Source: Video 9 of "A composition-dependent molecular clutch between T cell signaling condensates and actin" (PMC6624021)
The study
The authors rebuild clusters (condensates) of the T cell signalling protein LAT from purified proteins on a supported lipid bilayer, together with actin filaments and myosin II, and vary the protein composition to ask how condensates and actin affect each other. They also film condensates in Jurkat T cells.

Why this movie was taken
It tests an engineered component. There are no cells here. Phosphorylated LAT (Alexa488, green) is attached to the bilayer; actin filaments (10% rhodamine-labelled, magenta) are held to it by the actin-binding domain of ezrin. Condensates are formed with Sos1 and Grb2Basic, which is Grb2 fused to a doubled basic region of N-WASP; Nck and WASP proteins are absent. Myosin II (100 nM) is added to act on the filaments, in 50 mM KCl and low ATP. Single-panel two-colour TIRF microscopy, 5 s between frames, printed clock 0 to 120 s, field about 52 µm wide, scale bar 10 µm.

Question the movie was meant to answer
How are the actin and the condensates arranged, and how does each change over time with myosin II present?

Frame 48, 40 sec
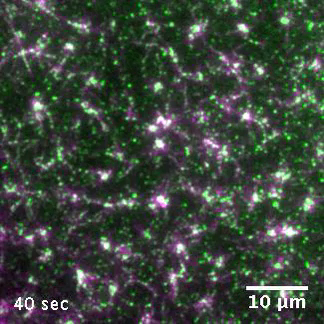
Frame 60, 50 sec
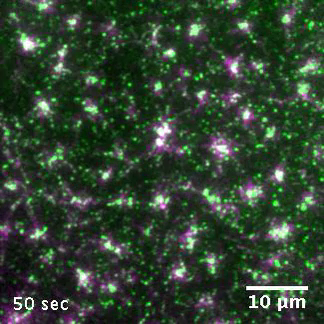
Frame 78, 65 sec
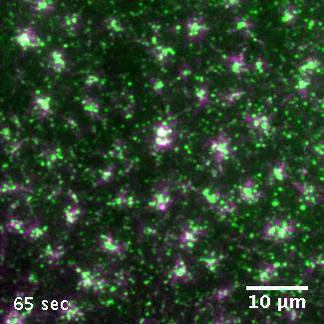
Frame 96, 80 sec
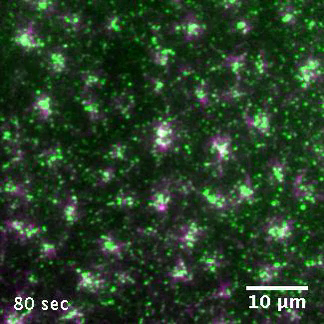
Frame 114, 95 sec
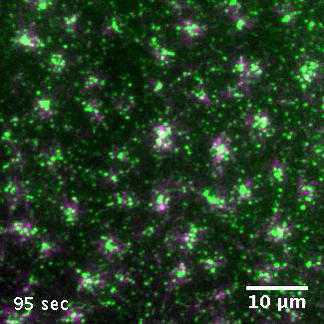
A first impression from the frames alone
Compact LAT cores become more granular late, as if crowding were reversible. Seen: at 40 to 65 s the central aster holds two bright, nearly continuous LAT cores inside actin. From about 85 s, and clearly at 110 to 120 s, the same aster is a raspberry-like group of separate LAT puncta while its actin dims. The aster to its right changes in the same way. This goes beyond puncta failing to fuse: joined-looking cores later resolve into parts. Known: liquid droplets in contact normally coalesce and stay merged. Inference: myosin tension and dense actin may press distinct gel-like or actin-coated condensates together, and they relax apart when filaments leave or ATP runs low. Alternatively, bright overlapping signal hid puncta that were always separate.

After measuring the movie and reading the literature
Fading actin, not clear cluster splitting
Late in the film the protein clusters look grainier mainly because white (actin plus LAT) turns green as actin signal fades; the three clusters singled out do not clearly come apart in the LAT channel, although two of four field-wide measures hint at a slight loosening.

Some tests went against my first reading, and I put them first. Across 41 asters, one LAT peak counter rises late (2.16 to 2.60; 24 up, 13 down; p=0.012), and the dip between the two strongest LAT spots deepens (24 of 38 asters; p=0.018). The rise is as large in asters with little clipping. When I dimmed early actin to its late level the grain did not increase, so fading actin does not by itself create it. Spots also move: half of those at 120 s have a match at 60 s, against 23% by chance. I therefore withdraw the claim that the grains were there all along.

What is solid is the colour. The first reader saw white, continuous cores at 40-65 s become green grains by 120 s. White here means actin and LAT both bright. Actin falls by a third, in 40 of 41 asters, while LAT holds, and white pixels in the central aster go from 106 to none. Exchanging actin levels between early and late frames removes the white or brings most of it back.

What is not confirmed is separation of the named cores. In LAT alone, 0 of 3 named asters clearly separates: their peak counts change by +0.25, -0.25 and -0.25. The central cores become more bridged (0.81 to 0.97 of peak) and the upper-right cluster, formed only at about 60 s, tightens. In the merged image only the central aster gains peaks, by 1.75, which fits what the reader saw.

Across the field, a second counter finds no change (3.99 to 4.04; 19 up, 17 down, 5 same), nor do aster radius and spacing. That counter loses 0.8 spots when asters are shrunk by 15%, and the 95% interval of the real change is -0.26 to +0.34, so a general relaxation of that size is unlikely. A small loosening without expansion remains possible; the measures disagree and the p-values are not corrected for many tests.

Four of five other contraction panels show no clear late rise in spots; N-WASP Basic rises while assembling.

The paper pictures granular asters at 2 min (Fig. 5B) and comparable ones in Figs 2 and 3, but the passages read do not describe late reopening. Contraction is known to split lipid domains (PMC5429089).

Seen: actin dims and the white look goes. Untested: why actin dims, whether condensates fuse, and any role of tension or ATP. Reversible crowding is not supported by this movie.

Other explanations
1) Slight real local loosening or sorting of LAT puncta inside asters, no net expansion: about 25%. For: h-maxima, saddle, LAT-actin correlation 0.71 to 0.53 (36 of 41), failed granularity swap. Against: LoG, core counts, radius, spacing flat; 0 of 3 named asters. 2) Reversible crowding, cores pressed by myosin and relaxing when filaments leave or ATP runs low: about 5%. Needs tension, ATP or FRAP data, which do not exist here; expected expansion absent in mean radius. 3) Focus or noise change: about 5%. Background LoG falls slowly, 2.8 to 2.1, and DoG granularity has a lower mean although 34 of 41 asters rise a little.

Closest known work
Nearest opened: PMC5429089 (passages): actomyosin contraction moves, fuses and splits lipid domains on bilayers. Same force source and geometry; differs in being lipid domains, split by pulling, not relaxation. PMC6624021 (source, opened): same assay, granular end state pictured. PMC11648614 (passages): actin polymerisation counteracts N-WASP condensation; no myosin. PMC9361016, PMC4238058: abstracts only. Left as new: at most an unexplained, small late loosening of LAT spots in asters, seen by two measures in one movie.

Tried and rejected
Clipping as the cause of the h-maxima rise: rejected, same rise with little clipping; gain up to 1.5 lowers h-maxima only 2.61 to 2.51. Actin masking as the cause of grain: failed its swap test. 'Grains there all along': not supported by persistence. Central bridging as a field-wide rule: rejected, the field goes the other way. The first shrink test had an added blur; rerun without it. First crops off-centre, redone. Not possible here: FRAP, raw data, ATP or myosin inhibition.

